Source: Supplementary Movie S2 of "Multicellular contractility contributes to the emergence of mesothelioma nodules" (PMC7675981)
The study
Malignant pleural mesothelioma is a tumour of the cells lining the chest cavity, and in patients it forms nodules on the pleural surface. The authors film human mesothelioma cell lines kept at high density for many days, and use drugs to test what myosin II activity does in how the cells arrange themselves.

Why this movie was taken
It compares two parallel cultures of SPC111 human mesothelioma cells, in phase contrast with no fluorescent marker. Left (Ctrl): untreated. Right: given 40 µM blebbistatin, a myosin II inhibitor, after the cells attached; it was removed after 4 days (96 h) and filming went on. The label on the right gives the current drug concentration; a red 0 means that the drug has been removed. The printed clock runs from 0 to 228 h; 138 frames, so about 1.7 h apart on average. Scale bar 100 µm.

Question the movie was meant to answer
How does the arrangement of the cells change over days with and without the myosin II inhibitor, and does anything change after the drug is removed?

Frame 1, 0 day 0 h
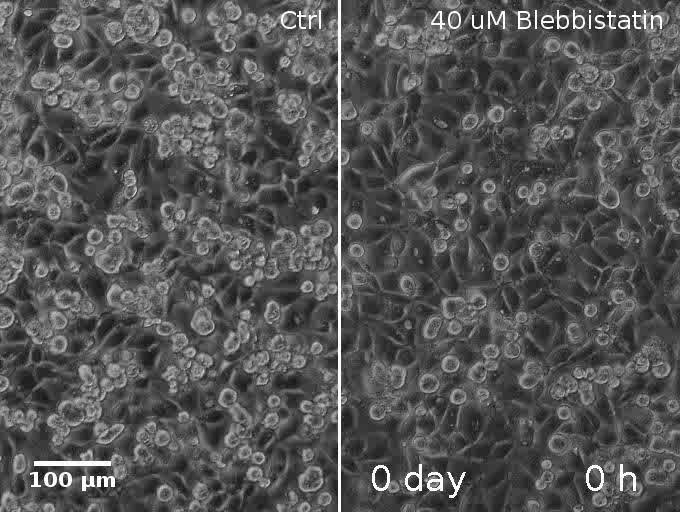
Mesothelioma cells arise from the lining of the chest cavity, and like other epithelial-type cells they grip the substrate through integrin adhesions and one another through cadherin junctions. Inside each cell, myosin II motors pull on actin filaments, creating cortical tension and traction that pass through these adhesions to neighbours. In a crowded sheet, that pull could either hold an even layer under balanced tension or, if cohesion beats adhesion to the substrate, gather cells into mounds, perhaps resembling the nodules in patients. Blebbistatin blocks myosin II's force-producing step. In fibroblasts it also dismantles stress fibres and mature focal adhesions, which need tension to last, and these begin to re-form within minutes of washout (PMC3396643). Washing it out at 96 h therefore tests whether the arrangement depends on myosin II activity, but through force and adhesion together.

At the start, both cultures already form a nearly confluent layer of flattened, polygonal to elongated cells touching along their borders. On top sit rounded, refractile cells, singly or in small clumps; these are probably surplus cells that found no room to spread, with some dividing or dying cells among them. The control carries visibly more of them, so the two cultures do not start identical, and this must be remembered when comparing them. No large-scale pattern has emerged in either.

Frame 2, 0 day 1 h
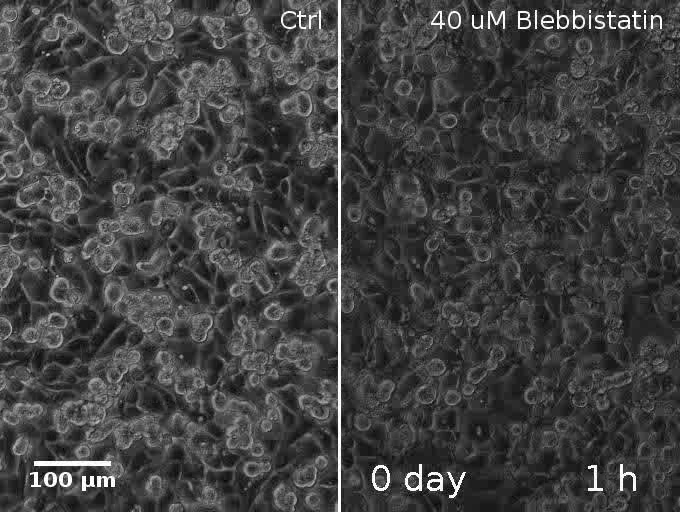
In the control, the surplus cells on top of the layer are beginning to stick to one another. Within about an hour, many that sat singly or in loose groups have joined into larger, more compact clusters, where individual outlines are harder to trace, and the layer between them is more exposed. Loosely attached cells probably meet as they crawl or are carried by the moving layer, then hold on through cadherins; cortical tension may help round up the clusters. Some surplus cells may also have settled into the layer. The sheet beneath stays continuous, so this is clumping on top of it, not yet a rearrangement of the sheet itself.

Under blebbistatin, the upper cells remain mostly single or in small groups or short chains. Myosin II should already be blocked, since the drug acts within minutes in other cells, but fewer surplus cells here also means fewer encounters. The dimmer, lower-contrast image should not be read as cell flattening.

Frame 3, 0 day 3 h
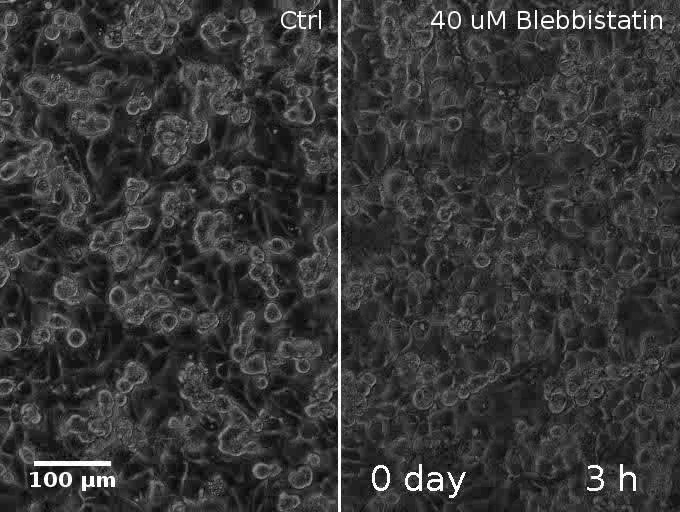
In the control, the upper cells keep consolidating: over two hours, loose groups have drawn into fewer, more compact clumps, several with smooth shared outlines that hide the borders between cells, and more of the underlying layer lies bare between them. This resembles aggregate compaction in other cell types, where cadherin contacts expand while cortical actomyosin rounds the outer surface, and that is probably happening here. Not all of the clearing need be clumping, because some single cells may have settled into the layer. The sheet itself remains continuous, with stretched cells still spanning the gaps between clumps.

Under blebbistatin, upper cells also touch in small groups, and one beaded chain persists with its cells still individually rounded. Contact therefore does not require full myosin II activity, whereas compaction may. That remains tentative, since this culture began with fewer surplus cells and its low contrast hides borders.

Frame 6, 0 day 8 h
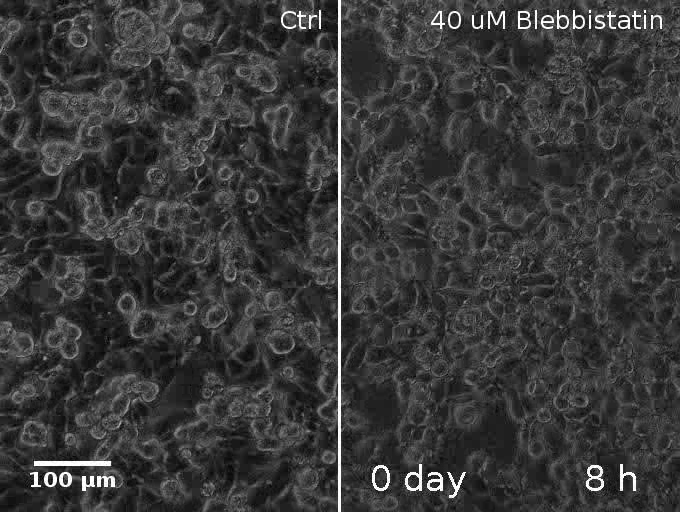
The upper cells in the control now regroup rather than simply keep compacting. A single rounded cell joins its neighbours by 5 h, and they remain together as a lobed cluster at 8 h, while further along an elongated clump links with smaller groups into a curved chain. Other clumps lose their smooth outlines and blend into the layer, probably because cells adhere to it and spread, although dispersal is also possible. My earlier picture of steady compaction was therefore too one-directional. Clump shape probably reflects a contest between cohesion plus cortical tension and adhesion to the layer below. The sheet still shows no large-scale retraction.

Under blebbistatin, the beaded chain is no longer recognisable by 8 h, and flattened, angular cell outlines stand out more than rounded cells. Its cells have probably spread or separated, as low cortical tension would allow. Smooth patches without visible borders have also become more obvious; these could be very thin cells or gaps, which this low contrast cannot distinguish.

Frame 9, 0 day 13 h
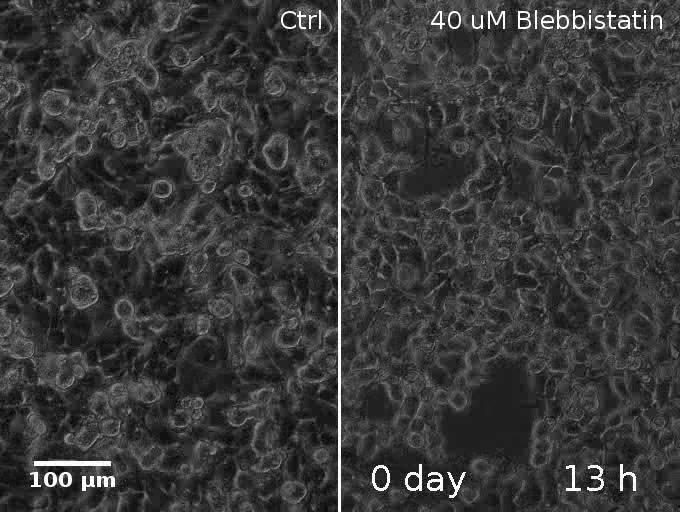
Clumps on the control layer now follow two courses. One lobed clump rounds up into a smooth, compact oval between 8 and 13 h and its notch disappears, as expected if cadherin contacts expand under cortical tension. Nearby, the curved chain loses its outline, and by 13 h its cells form a broad, grainy patch continuous with the layer. This supports spreading into the layer, although some cells may have moved away. The sheet shows no wide opening.

Under blebbistatin, the smooth patch low in the culture enlarges into a sharply bounded opening roughly 100 µm across, mostly by 11 h, then changes little. Cells line its rim, so I now favour bare substrate over very thin cells. A smaller opening higher up also grows, then partly blurs. Gap opening therefore does not require full myosin II activity; uncoordinated crawling, weak local adhesion or residual contractility could each let neighbours part. The cells around the gaps stay connected, and many now show bright phase halos, so they are probably thick and domed rather than flat. Crowding into the remaining area could cause this, yet no compact mounds form.

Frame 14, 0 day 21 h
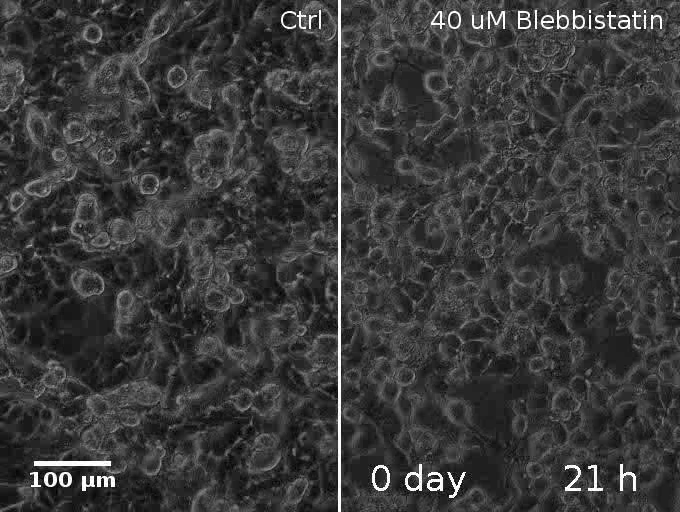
Control clumps are now linking into larger assemblies, and the layer beneath them is becoming uneven. Beside one lobed clump, neighbouring cells and clumps draw into a continuous row by about 20 h and stay joined, as expected if cadherin contacts hold after moving groups meet. Compaction is reversible: one compact clump turns lobed at 15 h and is smooth again by 16 h, so cells probably keep rearranging inside it. Near the upper edge, a stretched strand of cells extends from a clump from about 18 h, and a sparser area crossed by thin processes widens lower in the layer. Both would fit contractile pulling through the sheet, but migration alone could also produce them.

Under blebbistatin, the large opening shrinks between 15 and 18 h as cells enter it, then is broad again but bridged by 21 h, while new gaps appear elsewhere. Its earlier stability was only temporary. Cells evidently still crawl, probably by actin-driven protrusion, and continually redistribute without gathering into compact mounds.

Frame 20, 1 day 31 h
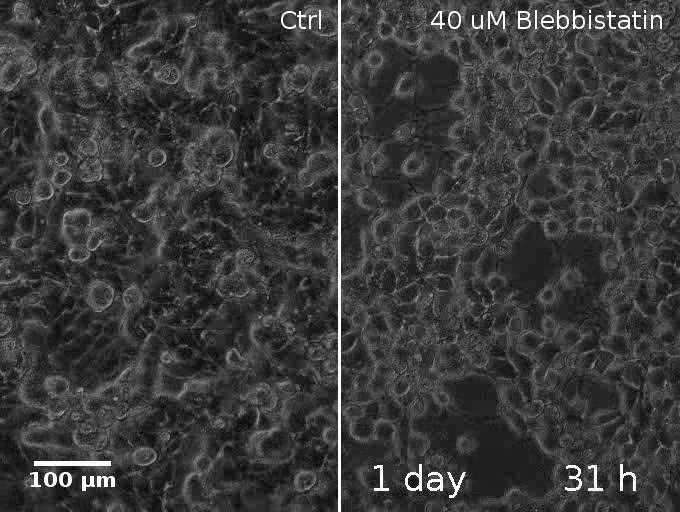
Under blebbistatin, the layer separates into crowded, cobblestone-like territories and thinly occupied clearings. Near the top, a small gap enlarges from about 23 h and by 28 h is a clearing well over 100 µm long; the middle clearing persists with a shifting rim, and the lowest is broad again by 31 h. The few cells inside have raised centres, and fine lines cross the smooth area around them, so my reading of bare substrate may be too simple: thin lamellae could cover part of it. Low cortical tension would favour such spreading. Cohesion probably keeps the rest crowded, yet no mounds form.

In the control, the row beside the lobed clump bunches together by 25 h, then breaks up, leaving a smaller lobed clump by 31 h; linking was therefore temporary. The sparse lower area partly refills with stretched cells, while raised, curved bands appear in the layer nearby. These may be early ridges gathered by contractile pulling, but crowding or overlapping migration could also make them.

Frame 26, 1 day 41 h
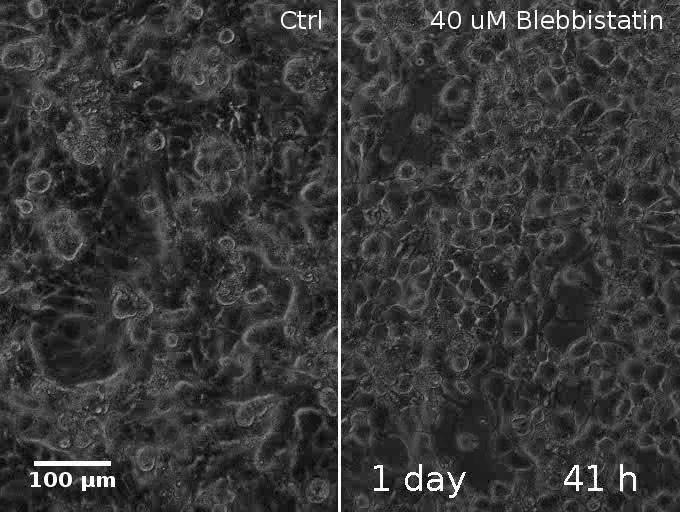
The control layer now reorganises at the scale of many cells. The sparse lower area, which had partly refilled, becomes by 40 h a rounded basin about 100 µm across, with a thick curved lower rim and stretched cells still crossing it. This strengthens the case for contractile pulling: a smooth arc is what a rim under tension would adopt, as cells draw back and pile up there, although crowding could also thicken it. Above, two rounded bodies meet by 38 h and merge into one angular clump by 41 h, the lobed clump becomes more oval, and other upper cells gather into a grainy mass.

Under blebbistatin, the layer goes the opposite way. Cells close much of the middle clearing by 38 h, and the top and lowest ones shrink, leaving a more even cobblestone. The separation into territories I described was therefore transient. Crawling and spreading, perhaps helped by proliferation, probably fill the space, while low tension leaves little to pull it open again.

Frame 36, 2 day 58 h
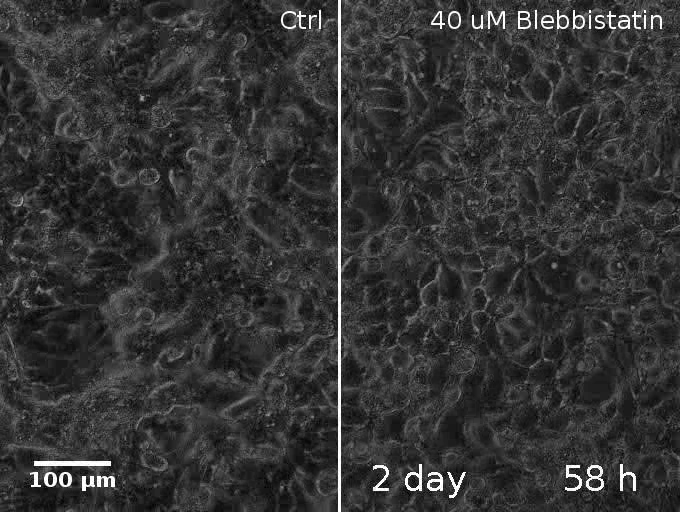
The control cells now gather into connected ridges rather than separate mounds. A raised diagonal band appears by 53 h, reaching toward the clump beside the basin, and is still there at 58 h, while the basin's lower rim becomes a broad, grainy belt. The basin persists with stretched cells across it, as expected if contractile cells pull the sheet into thick cords around thin areas; converging migration or crowding could contribute. Meanwhile the oval clump above the basin flattens and is lost in the layer by 58 h, so its earlier compaction did not commit it to becoming a nodule. One rounded cell becomes a touching pair at 55 h, two separate bodies by 58 h, probably a division, so proliferation may add to the crowding.

Under blebbistatin, closing is not steady: the top clearing is broad again at 45 h and still open at 48 h. Cells then close the lower clearing by about 50 h and the top one by 53 h, leaving broad, flattened cells there and only a small gap lower down. The layer is nearly continuous, without comparable ridges, consistent with spreading and crawling persisting while coordinated pulling is weak.

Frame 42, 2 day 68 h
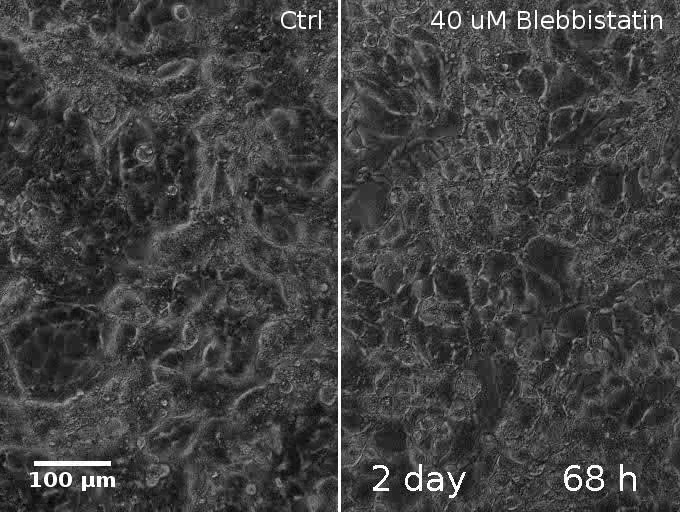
The control cells are organising their ridges into a mesh around thin areas. Between 58 and 68 h, the grainy mass near the top extends a tapering tongue downward, and across from it cells thicken into a broad upright band by about 65–68 h. Together with the older diagonal ridge, these border a second thin area. The first basin gains a more complete rim, including a fine upper edge, while the cells on its floor look more polygonal than stretched by 68 h. A tapering tongue and taut, curved rims fit actomyosin tension carried through cadherin junctions, with the thin floor perhaps still anchored by substrate adhesions; directed crawling into the ridges could contribute. Sharper contrast in the last frame exaggerates some edges, but the band and tongue were already emerging earlier.

Under blebbistatin, cells cover the small lower gap, while a narrow thin area nearby opens by about 60 h and persists. Broad, flat cells still mix with crowded cobblestone, without raised ridges, so spreading and rearrangement continue without large-scale gathering.

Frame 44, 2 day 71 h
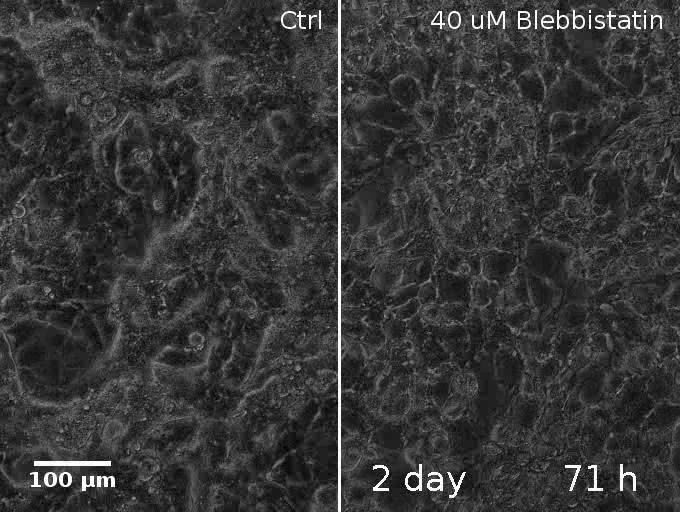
The control cells are joining separate ridges into a continuous wall. The rounded clump beside the first basin loses its outline by 70 h. By 71 h its place is taken by a smooth rim that runs almost unbroken up into the band bordering the second thin area. The basin widens by roughly 20 µm on this side while its opposite edge stays put, and long, thin strands now cross its upper part. One-sided retreat with stretched strands left behind fits cells pulling back into the ridge while some adhesions hold. A few µm per hour is also within reach of crawling, so shape and speed alone cannot prove contraction. In a small pocket nearby, an elongated bright cell rounds up by 71 h with small beads along its edge, either entering division or blebbing as it dies.

Under blebbistatin, cells partly cover the smooth area at one side, while the narrow thin area and a broad, flat cell persist. Local spreading continues, without ridges joining up.

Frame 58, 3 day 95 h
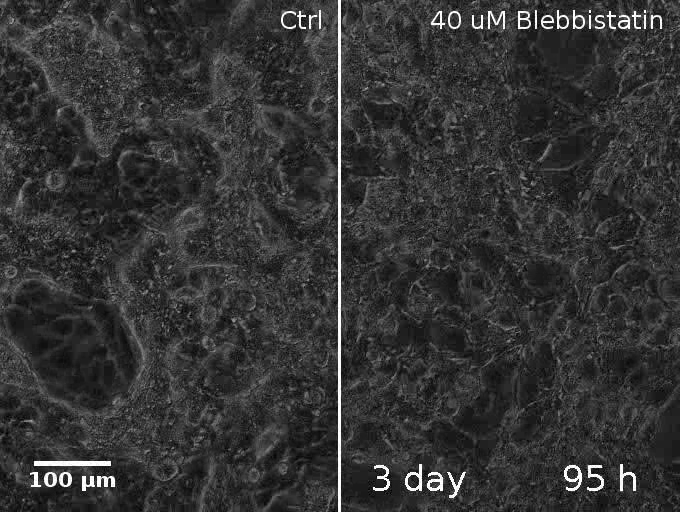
The control cells have turned a ragged mesh into a few thick territories around sharply bounded thin areas. The first basin becomes a smooth, slanting oval about 200 µm long. It enlarges mainly between 86 and 91 h, from about 140 to 200 µm, when its upper and ridge-side edges retreat together, then holds nearly steady. Its lower-left wall moves inward, so the boundary is reshaped, not just widened. Slow change, sudden yielding and a smooth rim fit actomyosin tension pulling until some adhesions or cell contacts give way, though crawling could contribute. Thin cells still line the floor as a network. The grainy mass near the top, already clean-edged on its outer side by 75 h, becomes a dense wedge, while pockets beside the basin fill in, probably by gathering plus proliferation.

Under blebbistatin, crowding also advances, but without a raised boundary. The fine, grainy patches of small, closely packed cells seen at 71 h spread across much of the upper culture by 95 h and merge diffusely into their surroundings, while broad, flat cells and thin areas persist or reappear between them. Packing, perhaps with rounded cells piled on one another, therefore does not need full myosin II activity; smooth walls and clean edges may. After nearly 96 h in drug there are still no raised walls: a clear baseline for washout, despite unequal starting densities.

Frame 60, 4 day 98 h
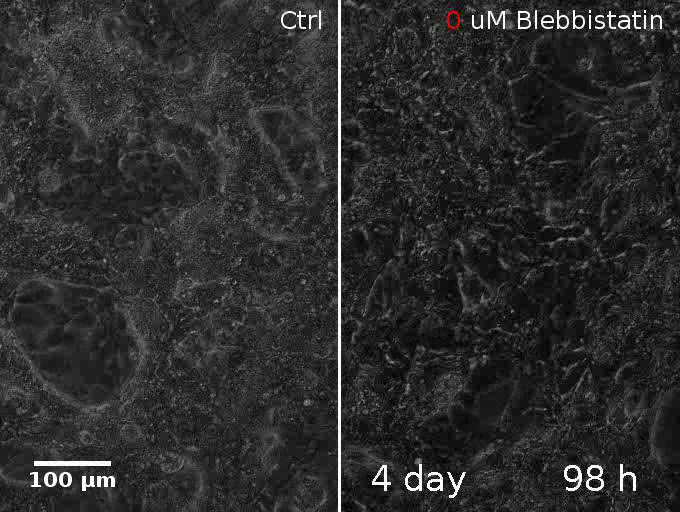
Two hours after washout, the treated cells show no rearrangement that can be pinned on renewed pulling. Strands and bright cell borders still divide the upper clearing, but cells already spanned it with such borders from about 78 h, in the drug, and they are not stronger now. The culture's sudden darker look, and the narrow borders and bright specks that stand out in the crowded layer, appear at 96 h along with the medium change, so they are at least partly optical. Myosin II could nevertheless be recovering. In fibroblasts, actin bundles reappear within minutes of blebbistatin washout (PMC3396643), but at concentrations above about 10 µM the drug can precipitate, stick to surfaces and redissolve slowly, so washout may be incomplete (PMC4886532). Gathering would in any case need many cells to rebuild adhesions and pull together for longer. No ridges or mounds have formed.

In the control, the contrast also softens, but the first basin persists and its outer side edge moves inward by about 10 µm by 98 h. The thin area across the ridge keeps a sharp, angular rim at 96 h and then narrows to a slanting wedge, so walls are still being reshaped.

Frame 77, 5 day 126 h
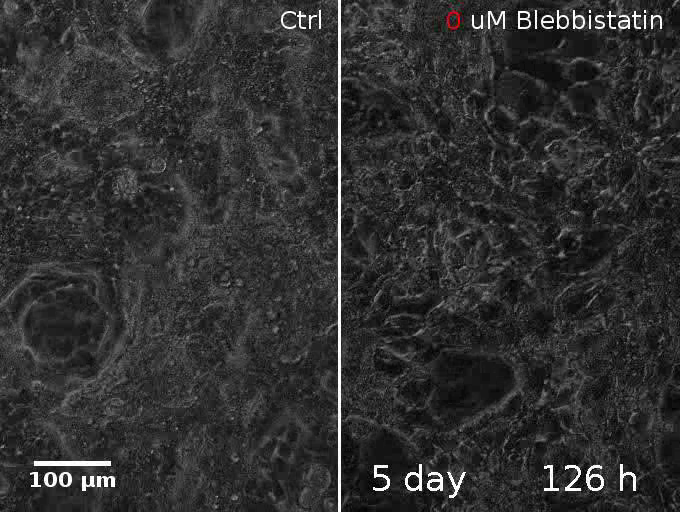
After washout the treated cells begin to build a tensed-looking boundary, though not yet mounds. Thin strands still cross the lower clearing at 108 h and one remains at 116 h; by 121 h its edge is angular, and by 126 h a smooth, thickened rim surrounds an opening about 110 to 130 µm wide. Cells bordering the upper clearing now frame polygonal pockets, and elongated cells lie in bundles nearby. Restored myosin II, pulling through junctions for many hours, would explain this. Yet gaps of this size also opened in drug, so the rim is stronger evidence than the opening.

The control cells round the grainy wedge near the top into a compact, distinct mass, roughly 100 by 125 µm at 103 h and still there at 126 h. Cohesive cells pulling inward would give this outline, and it is the most nodule-like structure so far, though its height cannot be read. Cells also close in on the first basin. It shrinks and rounds mainly by 113 h, and by 126 h an inner ring roughly 110 µm across sits within an older outer rim. I had read taut rims as cells pulling outward; tension along a rim can also close it like a purse string, with crawling or proliferation helping. Cells largely fill the wedge-shaped thin area, while another basin forms near the top edge.

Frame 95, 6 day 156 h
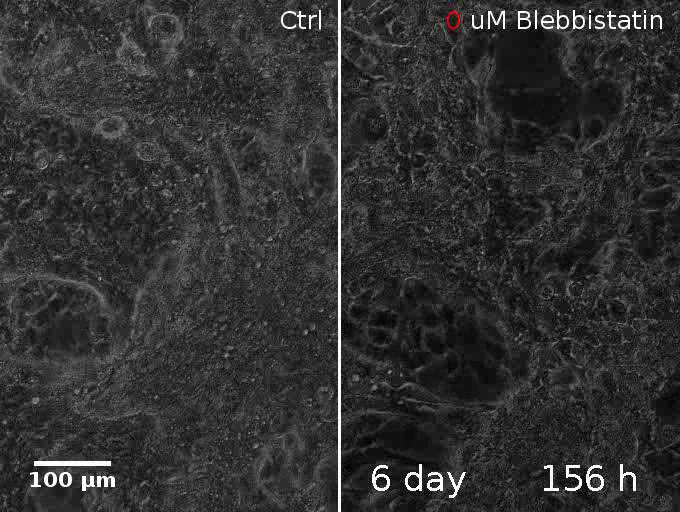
The washed-out cells now hold open large, rounded basins, much as the control did on day 3. In the upper clearing, strands still divide the pockets at 131 h. By 136 h one smooth-rimmed opening about 170 µm wide has replaced most of them; it briefly looks two-lobed, and remains broad at 156 h. The lower clearing does not simply widen. Cells blur its smooth rim by 136 h, then a basin re-forms, reaching roughly 200 µm, floored by a polygonal network of thin cells with taut bundles along its lower side. Meanwhile the surrounding layer becomes finer-grained and probably denser. Restored myosin II pulling many linked cells together would explain this, although longer culture and proliferation could contribute. There are still no clear mounds.

In the control, the first basin stops closing: its inner ring disappears by about 151 h, leaving one arched rim, so my purse-string reading does not hold for this basin. The top basin does seem to contract, from about 75 to 45 µm after 141 h, beside a broad, dense territory that persists.

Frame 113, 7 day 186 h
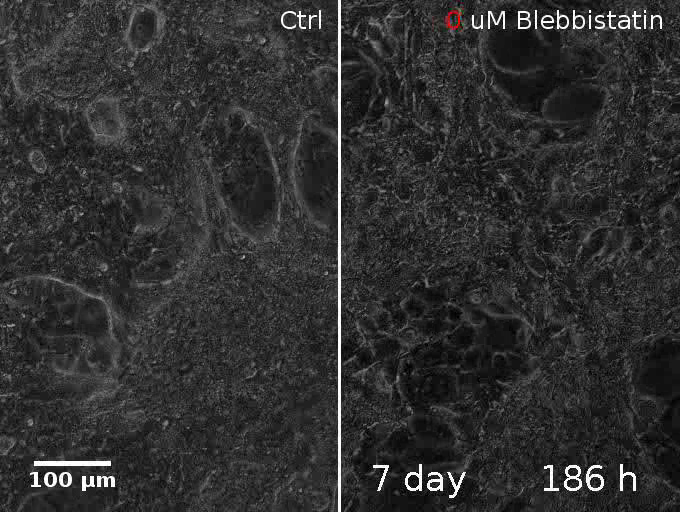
The control cells now carve new basins beside the dense territory. A faint thin area between curved ridges is outlined by 166 h and loses definition around 176 h. By 181 h two tall basins stand side by side, and by 186 h the inner one is about 165 µm long, with smooth, tapering rims and a narrow wall of cells between them. Tension along both rims, probably from myosin II, would draw cells into such a wall, though migration could contribute. The first basin narrows to an upright oval by 171 h, then broadens again, so it is being remodelled rather than closed.

The washed-out cells keep making similar basins. A smooth oval compartment appears in the upper clearing by 166 h and persists, bounded by taut curved strands; it could be bare substrate or a very thin cell. Cells divide the lower clearing into small polygonal pockets and its rim largely disappears, while another basin expands at the side after about 176 h. Finer-grained, dense territory now borders them, but still no distinct mounds.

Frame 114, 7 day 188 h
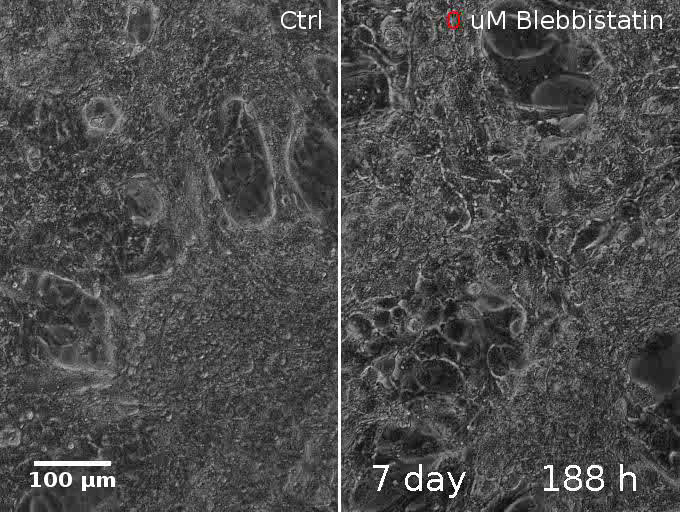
The cells keep established basins with little real rearrangement in two hours. The whole image brightens and sharpens in both cultures at once, and both fields shift by several µm, so much of the newly crisp texture is focus or illumination rather than biology.

In the control, the first basin keeps the angular outline it already had at 185–186 h: an arched upper rim meets a straighter, ridge-side wall at a corner, around polygonal thin cells. Only the outer end of the arch bends more sharply, which may be better resolution. Corners that last through several frames suggest that tension pulls unevenly along the rim, perhaps where adhesions hold. The paired tall basins and their dividing wall persist, and a rounded area about 50 µm across beside them gains a clearer edge.

In the washed-out culture, the oval compartment persists, and the curved, closed pockets that cells had already outlined in the lower clearing are still there. Short, bright curved strands also stand out in the dense layer; they could be cell borders under tension, but the contrast change makes that uncertain. No distinct mounds have formed.

